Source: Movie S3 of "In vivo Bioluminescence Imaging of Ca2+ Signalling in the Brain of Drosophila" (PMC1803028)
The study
The authors express the calcium reporter GFP-aequorin in chosen brain structures of living Drosophila and count the emitted photons over long recordings. The exposed brain is first incubated with coelenterazine; no excitation light is needed for the calcium signal.

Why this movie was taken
It is a recording with no stimulus mentioned, from a fly with GFP-aequorin in the ellipsoid-body (the paper uses the C232 GAL4 line, labelling a subset of ring-neurons). The paper places the ring-shaped arborisation in the centre of the brain and the cell bodies frontally, medially and laterally to it; a few other ventral neurons are also labelled. Top panel (inferred): bioluminescence, pseudocoloured 0-5 photons/pixel, where more light means higher calcium. Bottom panel (inferred): grey GFP fluorescence reference showing where the reporter is. Each frame sums 120 s of light and is shifted by 30 s, so neighbouring frames overlap; playback is 180 times faster. No clock or scale bar is visible.

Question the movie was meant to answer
Without a stimulus, does light emission from the labelled structures change over time, and if so, when and where?

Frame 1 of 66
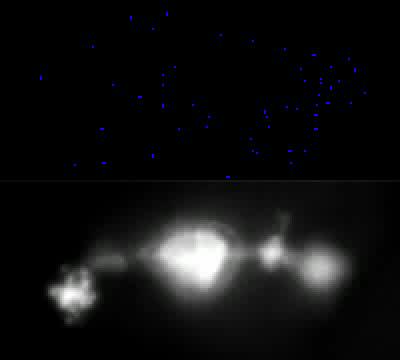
The GFP reference maps the ring-neuron circuit, but this opening sum does not show its starting calcium, because it is an exact copy of the movie's second-to-last sum. Neurites meet in a dense central arborisation, the ring, and faint tracts join it to a cell-body group on each side. The small bright swelling along one tract, and the faint neuropil along the other, are probably the paired bulbs where ring neurons receive input. In other work, C232 marks ring-neuron types whose dendrites lie in the bulb and whose arbors in the ellipsoid body are mainly axonal (PMC6278638).

When these neurons are active, calcium enters through voltage-gated channels and can also be released from stores. Calcium binding makes aequorin oxidise its coelenterazine and pass the energy to GFP, which emits a photon. Each charged molecule reacts once, and emission rises steeply with calcium, so resting cells are nearly dark.

The few scattered photons here, including a loose group near the out-of-focus cell bodies, are therefore no evidence of resting calcium, somatic leak or missing charged reporter at the start. The recording now tests whether calcium rises spontaneously, and whether somata, input neuropils and ring do so together.

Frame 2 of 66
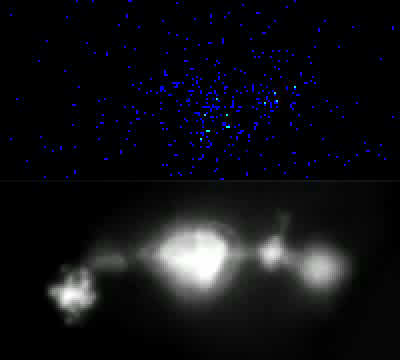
The ring neurons hold a low calcium-dependent glow, and this is the first sum that really shows their starting state. About 430 photons arrive over 120 s, most densely over the central arborisation, so the ring neurites contain charged aequorin and enough calcium, at rest or in brief unsynchronised entries, to drive some of it. The jump from the opening frame is not a calcium rise, because that frame is out of sequence.

A second, smaller group lies over the lateral swelling, with about 11 photons where scatter from the ring would predict about 3. If this swelling is an input neuropil, its dendrites probably also carry some calcium, as expected when the same neurons receive ongoing synaptic drive. The faint neuropil on the opposite tract shows no such excess.

Neither cell-body group stands out from its surroundings. Calcium-dependent light is therefore strongest in neurites, although low charged reporter in the somata would look the same. Whether this glow is steady or the tail of an earlier event cannot be told from one sum.

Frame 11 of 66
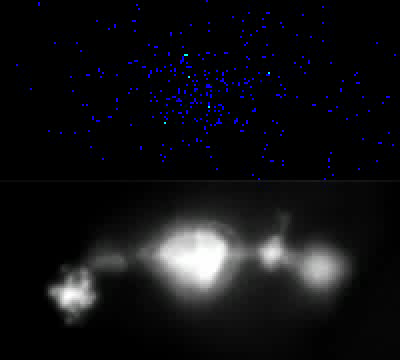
The ring neurites keep emitting at a low, nearly constant level. The central arborisation gives as many photons as it did about 270 s earlier, and this 120 s sum shares none with frame 2's, so calcium-dependent light there is sustained or repeatedly renewed. Light over the whole field falls by about a fifth, and the occasional spots that catch two or more photons never build into a flash.

The lateral swelling glows at several times the level expected from scatter in the early part of this interval, then thins to roughly half that. Calcium may have fallen there as local input eased or pumps cleared it; depletion of a small charged aequorin pool, or chance at so few counts, is also possible. Because ring and swelling change separately, they need not share one event.

Neither cell-body group brightens in a lasting way. Ongoing unsynchronised synaptic activity or resting calcium could each sustain the ring's glow, and summing hides brief transients.

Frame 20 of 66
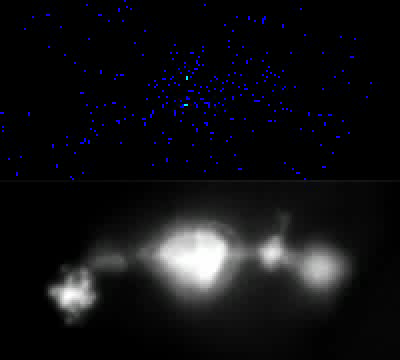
The ring neurites are still giving off light without a burst, but their glow is slightly weaker than 270 s ago. Photons over the central arborisation fall by roughly 15%, most clearly late in the interval, and light over the whole field drops by a similar fraction. The two 120 s sums share no photons, so the remaining glow is new emission.

Calcium in the neurites may be drifting down as spontaneous input wanes and pumps and exchangers clear it. Slow consumption of charged aequorin could look the same, and over this interval alone chance could account for much of the change in the ring.

The lateral swelling keeps a weak glow, with about 9 photons midway to late where scatter predicts 2 or 3, so a little calcium probably still enters there. The out-of-focus cell-body group also collects a modest excess, about 13 photons in one sum against 2 expected, which hints at a brief or low somatic calcium signal but comes and goes. The sharply focused group stays near background, so nothing here suggests coordinated firing of the ring neurons.

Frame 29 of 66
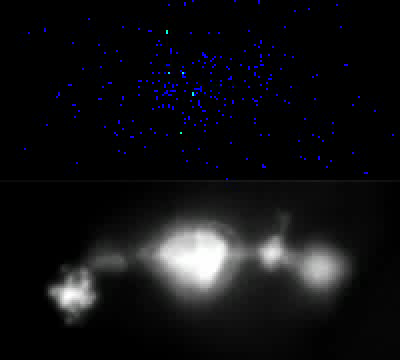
The ring neurites hold a low calcium-dependent glow, still with no burst of activity. Over the central arborisation it dips further at first, then returns to the level of 270 s ago, and all of its photons are new. Averaged over several independent sums, light from the whole field is now about a quarter lower than at the start, more than counting noise would give. A slow fall in resting calcium or spontaneous input, or gradual loss of charged aequorin, could each cause it.

Spots that catch two photons come and go at different places instead of building at one site. Late on, photons gather slightly on the side of the arborisation toward the sharply focused cell-body group, which could be a few active neurites but is too weak to separate from chance.

The lateral swelling brightens again midway, with about 12 photons where scatter predicts 2, then fades, so its input neuropil probably has small calcium signals of its own. The out-of-focus cell-body group shows a slight excess early that does not last; the other stays near background. Weak, unsynchronised synaptic entry, pumped out as fast as it arrives, would fit all of this.

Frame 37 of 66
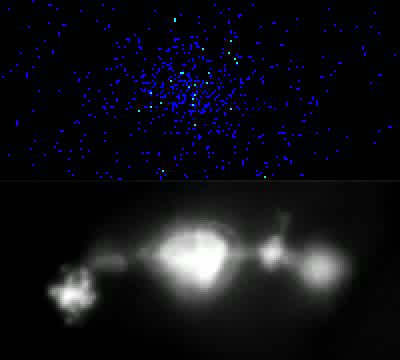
The ring neurites have probably begun a spontaneous calcium rise. Their glow stayed low for most of this interval, with at most a slight increase, and then the summed light roughly doubled in the last 30 s step. Because the other 90 s carry over from the step before, emission in the newest 30 s must be several times faster, so this is an abrupt onset rather than drift.

Photons, including many double-photon pixels, are densest across the central arborisation, so many neurites are probably active close together in time. Neither the lateral swelling nor either cell-body group forms a distinct cluster. The surrounding halo is probably light scattered by tissue, which hides finer spread. Synchronous input opening voltage-gated calcium channels would fit, perhaps amplified by store release; a sum this long cannot separate one large transient from a volley.

The rise also shows that charged aequorin remains, making depletion an unlikely cause of the earlier dimness.

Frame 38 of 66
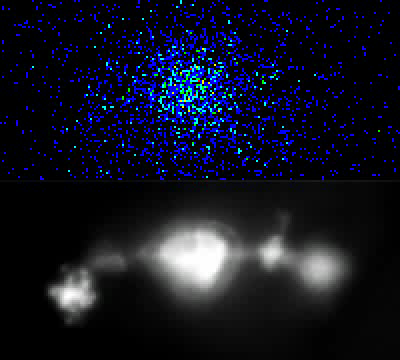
The ring neurites are now in a strong spontaneous calcium event, which confirms the onset suspected one step ago. Summed light has risen several-fold in a single 30 s step. If 90 s is shared with the previous sum, nearly all the extra photons come from the newest 30 s. Pixels with three or more photons pack the central arborisation, so many neurites probably fired nearly together, whether in one large transient or a volley. Because aequorin emission climbs steeply with calcium, the calcium rise itself may be much smaller than the rise in light.

A small knot of multi-photon pixels also appears near the lateral swelling, with looser light toward the opposite tract. Shared input reaching both compartments would fit, but scatter from the arborisation contributes. Neither cell-body group forms a matching cluster, so calcium entry is probably concentrated in synaptic neurites, perhaps with store release adding to it. Whether emission has peaked cannot be told yet.

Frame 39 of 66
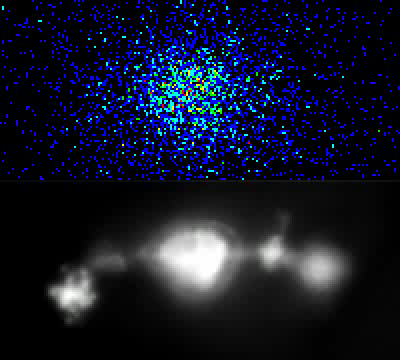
The ring neurites are still in the spontaneous calcium event, but their emission has already passed its fastest. The summed light rises by about half, because a dim early 30 s is replaced by a bright one. The fresh light, however, is about 1,750 photons against some 2,430 in the previous step, a drop of more than a quarter across the field and more over the arborisation itself. Calcium therefore probably surged within the previous 30 s step and is now falling, with pumps and exchangers clearing it; aequorin's steep calcium dependence exaggerates any fall, and spent reporter may add to it. A slowly decaying single transient fits as well as a volley.

The fall is uneven. Fresh light roughly halves in the core but holds steady on the flank toward the sharply focused cell-body group, consistent with neurites there staying active longer.

The knot near the lateral swelling partly disperses: its fresh light drops about as fast as the ring's, so scatter explains more of it and the case for separate input there is weaker. Neither cell-body group forms a distinct cluster.

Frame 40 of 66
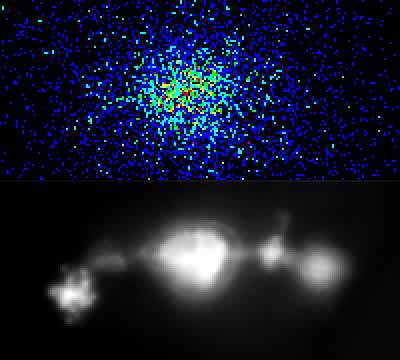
The ring neurites are prolonging their spontaneous calcium event at a declining rate. The summed light rises by about a quarter, but the fresh 30 s gives some 1,350 photons, roughly three-quarters of the previous step and little more than half of the first surge. The sum still grows only because the slice it drops predates the onset. Calcium is therefore probably falling from an abrupt early peak, yet light strong for three successive steps rules out one brief flash. Slow clearance, continuing but weaker synaptic drive, or store release could each sustain it. The display tops out at five photons per spot, so the core is slightly underestimated.

The densest gain lies in the core and its flank toward the sharply focused cell-body group, so those neurites stay engaged. On the same side, a distinct excess begins to appear over the faint neuropil along the tract, about 58 photons where scatter predicts 36. If this is the input bulb, its dendrites are becoming active after the ring's mainly axonal arbor. The lateral swelling and both cell-body groups do not yet exceed scatter clearly.

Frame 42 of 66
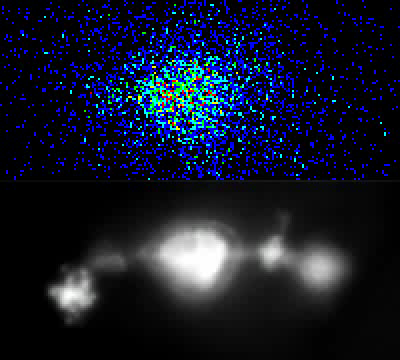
The ring neurites have passed the peak of summed light, though their fastest emission came earlier, in the first surge. Fresh light holds level in the first 30 s step, at about 1,370 photons, then slips to about 1,200. The sum climbs by a sixth and then falls by nearly a fifth, the fall coming mainly because the bright onset slice drops out. Emission is thus near half its peak rate about two minutes after the surge. Slow calcium clearance, with a brief renewal or plateau of synaptic entry, would give this course; consumption of charged aequorin would also dim the signal.

The event spreads toward the sharply focused cell-body group. Over the faint neuropil along the near tract, about 84 photons now gather where scatter from the ring predicts 33, and this light keeps rising while the ring fades. Its dendrites have therefore probably become active after the ring's axonal arbor, through local input or delayed spread within the same neurons. The lateral swelling on the opposite side also keeps more light than scatter predicts. Neither cell-body group forms a distinct cluster.

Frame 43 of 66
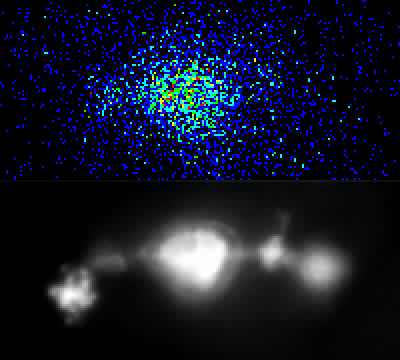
The ring neurites continue to wind down, while an input neuropil beside them is at its brightest. Summed light falls by about an eighth, and fresh emission slips to about 1,080 photons per 30 s, less than half of the first surge. Calcium is probably dropping as synaptic drive wanes and pumps and exchangers outpace entry; aequorin's steep calcium dependence would exaggerate a small fall, and loss of charged reporter could add to it. The arborisation dims across its whole width with little change in its centre.

Over the faint neuropil on the tract toward the sharply focused cell bodies, light instead rises to about 97 photons where scatter predicts 27, and much of it is fresh. A sparser gap separates it from the ring, so it is hard to explain as halo. If this is the bulb, calcium in its dendrites peaks two minutes or so after the ring, the reverse of simple flow from input to output. Local input or delayed store release could cause that.

The lateral swelling also holds more light than scatter predicts. A slight excess around the out-of-focus cell bodies beside it is too diffuse to count as a somatic response.

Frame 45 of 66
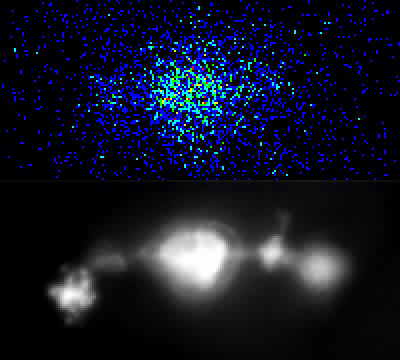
The ring neurites continue to come down from their spontaneous calcium event, smoothly and without a sudden stop. Summed light falls by about a tenth in the first 30 s step and an eighth in the second, leaving far fewer bright spots, while fresh emission slides from roughly 910 to 770 photons per step. That is about a third of the first surge but still some nine times the pre-event rate. Calcium is probably being pumped out faster than waning input lets it in, with consumption of charged aequorin possibly adding to the dimming. The light stays centred on the arborisation, so many neurites decline together.

Both probable input neuropils remain active beyond the ring's halo. The near-tract group still holds about 71 photons where scatter predicts 21, although its fresh light is now dropping. The lateral swelling holds about 58 against 24, with nearly steady fresh light, so it outlasts the ring and becomes the more active flank. Neurites on the two sides thus probably follow different time courses, with separate local input or slower clearance. Neither cell-body group forms a distinct cluster.

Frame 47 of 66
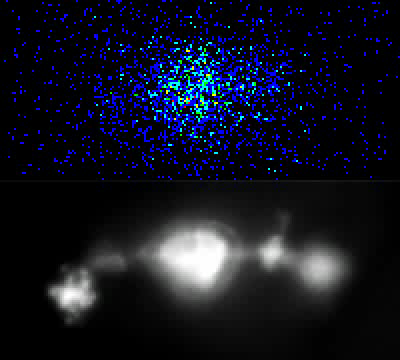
The ring neurites are still winding down from their spontaneous calcium event, but the decline is slow and calcium has not returned to rest. Summed light falls by about an eighth in each of the two 30 s steps, with fewer bright spots, yet stays roughly nine times the pre-event level. All the light in this sum postdates frame 43's, so the glow is fresh. Emission surged within a minute and has since been halving about every two minutes. Continuing, weaker synaptic volleys or slow clearance and store release could each produce such a tail; consumption of charged aequorin may also contribute.

The near-tract group loosens, and its fresh light falls low in the first step before partly recovering. It still holds about 40 photons where scatter predicts 16, so some calcium signal persists there. The lateral swelling and the neurites between it and the ring are now the clearer flank, with about 53 photons at the swelling against 18, and more than on the matching opposite stretch of tract. Scatter from a dimming ring does not explain that. Neither cell-body group forms a distinct cluster.

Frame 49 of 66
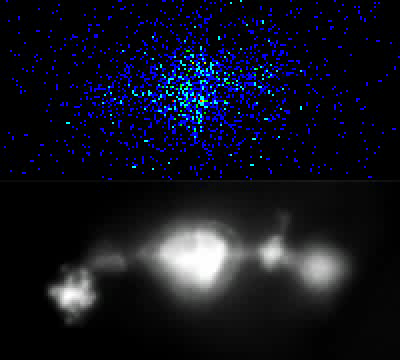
The ring neurites keep losing their calcium-dependent glow, but the spontaneous event is not over. Summed light falls by about an eighth in both 30 s steps, leaving mostly one or two photons per spot with a few brighter ones in the core. Half of this sum is new, so current emission is well below that of the early tail. Pumps and exchangers are probably clearing calcium as input weakens, with spent aequorin possibly deepening the fall.

As the centre dims, two flanking groups stand out: one near the lateral swelling, the other at the faint neuropil of the near tract. Each holds about 39 photons where scatter from the ring predicts 14 or 15. Fresh light at the near-tract site picks up again in the first step, then falls, while at the swelling it fades. Scattered ring light should fade with the ring, so neurites in the probable input neuropils on both sides carry their own calcium signal, either from local input or from slower clearance. Neither cell-body group forms a distinct cluster, so activity appears confined mainly to neurites.

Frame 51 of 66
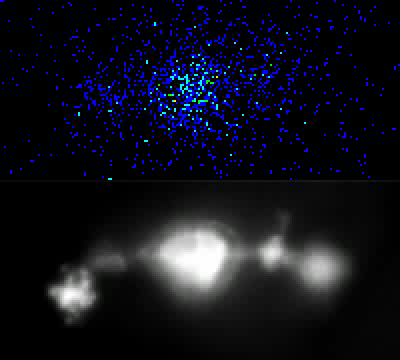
The ring neurites are settling further toward rest, with a residual calcium signal confined mostly to the core of the arborisation. Summed light there falls in both 30 s steps, five-photon pixels disappear and few pixels exceed two photons. Half of this sum is new, so the newest minute gave clearly less light than the one it replaced. Calcium clearance by pumps and exchangers probably now outpaces weakening synaptic entry, with some contribution from spent aequorin still possible. The concentrated core still looks brighter than the pre-event glow, so recovery is incomplete.

The two flanking groups no longer behave alike. The one near the lateral swelling thins along with the ring, which weakens frame 49's suggestion of persistent activity there. The near-tract group remains as a loose patch of mostly single photons, set apart from the ring by a sparser gap and roughly over its faint neuropil. Scatter explains that separation poorly, so weak local calcium entry is plausible, though counts are low. Neither cell-body group forms a distinct cluster.

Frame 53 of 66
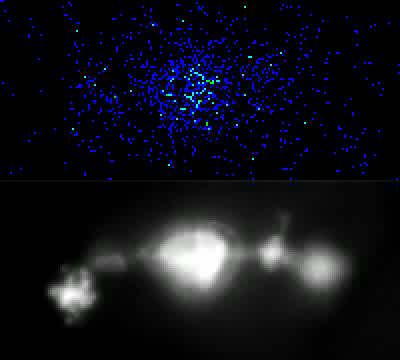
The ring neurites are still easing back toward rest, with no renewed burst of calcium. Summed light over the central arborisation falls in both 30 s steps, leaving mostly single photons around a small core of brighter spots. This sum shares no photons with frame 49's, so the remaining core glow is fresh emission, still about four times the pre-event level, and probably reflects weak residual synaptic entry or slow clearance by pumps and exchangers. Spent aequorin could still deepen the decline. Light across the surrounding field fades with the ring, as expected if much of the halo is scatter from it.

The near-tract group thins, but still holds about 21 photons where scatter predicts 7, and remains set apart from the ring by a sparser gap. Some local calcium signal therefore probably persists in this input neuropil. The lateral swelling has fallen closer to the scatter level, with about 13 photons against 8, so its local activity has largely subsided or is too weak to tell from chance. Neither cell-body group forms a distinct cluster.

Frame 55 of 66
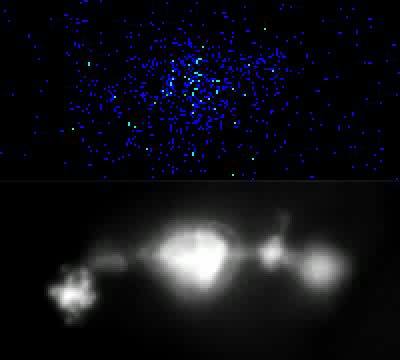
The ring neurites are in the late tail of their spontaneous calcium event, and calcium is still somewhat above its pre-event level. Summed light falls in both 30 s steps; the compact core of brighter spots breaks up, yet the arborisation still gives nearly three times its light before the event. Half of this sum is new, so the last minute gave clearly less light than the one it replaced. Emission has now declined for about eight and a half minutes after a surge that took less than about a minute, which suggests waning synaptic drive with slow calcium clearance. Some loss of charged aequorin could still deepen the fall.

The two flanking sites fade more slowly than the ring or hold their light. The lateral swelling has about 14 photons and the near-tract neuropil about 16, each where scatter predicts about 6. Scattered ring light should fade with its source, so a weak calcium signal probably lingers in both input neuropils, though counts are very low. Neither cell-body group forms a distinct cluster.

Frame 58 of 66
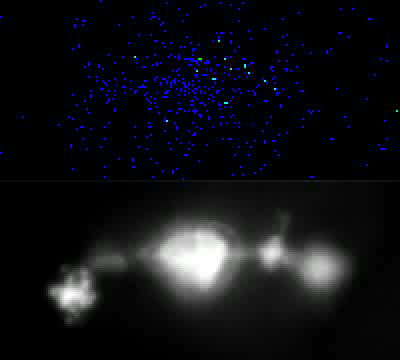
The ring neurites have nearly finished their spontaneous calcium event, with only a weak, diffuse glow left over the central arborisation. Summed light falls across all three 30 s steps, most clearly in the second, when the core of brighter spots breaks up. The arborisation's light is now only about 1.4 times its pre-event level. Three-quarters of this sum is new, so low current emission, not just the loss of old photons, accounts for the dimness. Calcium is probably close to its pre-event level as pumps and exchangers catch up with weak synaptic entry, although spent aequorin could also lower the glow.

The flanking sites have faded less than the ring. The lateral swelling keeps about 14 photons, as many as 90 s ago, although the ring's light has halved, and the near-tract neuropil keeps about 11; scatter predicts 3 or 4 at each. The probable input neuropils may therefore hold a weak calcium signal longer than the ring, as the swelling did before the event, though such small counts leave room for chance. Neither cell-body group forms a distinct cluster, leaving the event evident mainly in neurites.

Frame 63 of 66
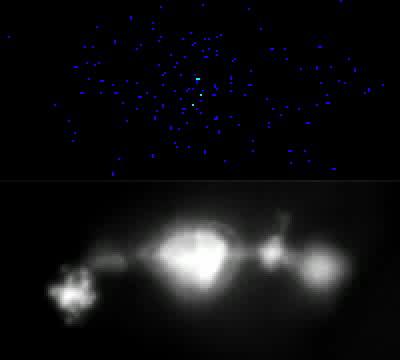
The ring neurites first return to their pre-event glow, and the near-darkness that follows probably says little about their calcium. Over the first three 30 s steps the light thins until both the arborisation and the whole field lie within the range seen before the event. Pumps and exchangers have probably cleared the event's calcium, and enough charged aequorin remains to report resting levels, although some loss could mask a small residual elevation. Recovery from the surge took about eleven and a half minutes.

In the last two steps the sum mainly loses photons. Fresh light falls from about 77 photons per step to about 20, and almost to none over the arborisation, within a single step. So abrupt a drop, shared by the surrounding field, is unlike the gradual decay before it and is unlikely to be neuronal. Light was probably cut off or the recording was ending, though sparse counts away from the ring continue, so the cause is not settled.

Neither the lateral swelling nor either cell-body group forms a distinct cluster, so no second event is visible before the cut-off.

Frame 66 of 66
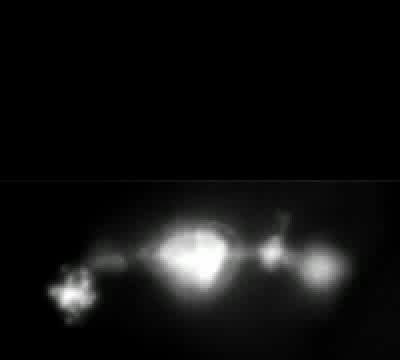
The ring neurites probably did not fall silent here; their light stopped being recorded. The running sum empties over three steps until not one photon remains anywhere, and resting neurons could not remove the background counts too. About 20 fresh photons arrive in the first step, 10 in the second and none in the third, so the record faded out over a couple of minutes instead of stopping all at once.

The last sparse photons avoid the central arborisation almost completely, although it glowed at its pre-event level shortly before. A loose group of single photons lies around the out-of-focus cell bodies. Weak somatic calcium or leak is possible, but with recording conditions apparently changing, these final counts are no guide to calcium anywhere.

Without a stimulus, then, the neurites showed one slow calcium event. Emission surged within about a minute and decayed over roughly ten, centred on the arborisation, with delayed light at the near-tract input neuropil and lasting light at the lateral swelling, and no matching rise in either cell-body group. Spontaneous synaptic drive is a likely cause, but the movie does not test it.

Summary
Ring neurons receive input on dendrites in the bulbs and send dense, mainly axonal arborisations into the ellipsoid body (PMC6278638). When calcium rises in them, charged GFP-aequorin emits photons, with each molecule reacting once and emission climbing steeply with calcium. Taking 30 s per frame, the neurites held a weak glow over the central arborisation, and in patches at the lateral swelling, for about 18 min, drifting down by about a quarter and then recovering slightly. At about 18 min (frame 37) the light doubled. Emission was fastest in the next 30 s (frame 38), at about 2,400 photons against 80 to 100 per step before, then fell, halving about every two minutes. The 120 s sum peaked later, near 20 min (frame 41), only because it carries early light forward. As the ring faded, light grew at the near-tract neuropil, probably a bulb, brightest around frame 43, and lingered at the lateral swelling. Ring light was back in its pre-event range by about 30 min (frame 61). Calcium clearance and waning drive probably caused the decay, although spent aequorin could contribute. Neither cell-body group showed a clear matching rise. The final darkness (frames 62 to 66) is probably a loss or end of recorded light.

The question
Yes: without a mentioned stimulus, light emission changed strongly, in one slow event centred on the arborisation. Frames 37 and 38 show the surge in emission, and frames 39 to 61 its decay, though the running sum keeps rising to frame 41. Frames 2 to 36 show the low glow beforehand. The flanking neuropils were also active: the near-tract site clearly from frame 40 to about 55, at up to three and a half times the light scatter predicts, and the lateral swelling most clearly from frame 43 to 49. The movie answers "when" to within about 30 s and "where" for the ring and probable bulbs, with scatter hiding finer detail. It does not show the cause or whether events recur. Frame 1 is a copy of frame 65 and tells nothing about the start.

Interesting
1. Emission surged within a minute but decayed over roughly ten. This could mean slow clearance, store release or persistent weak synaptic drive. I am confident of the asymmetry, not its cause, since reporter consumption also shapes the decline. Test: reanalyse the photons at one-second resolution, release the remaining light with detergent and calcium to correct for consumption, then block sodium channels or store release.

2. The arborisation flared without a clear somatic cluster. Calcium entry may be confined to neurites. In the companion potassium recording (Movie S2) both cell-body groups emit strongly, after the ring, so such somata can hold charged reporter; whether these did is unproven. Confidence is moderate, because one group is out of focus. Test: depolarise the same fly with potassium after a spontaneous event, and image a second calcium indicator at cellular resolution.

3. The probable input neuropil on the near tract brightened one to two and a half minutes after the ring surged, when simple flow from dendrites to axons would predict the opposite order. The event may start in the axonal arbor, perhaps through the strong reciprocal connections found within these ring-neuron types (PMC6278638), with later input or store release in the dendrites. Confidence in the delay is fairly good, in the mechanism low. Test: compare regional time courses across many flies after scatter correction, and silence candidate bulb inputs.

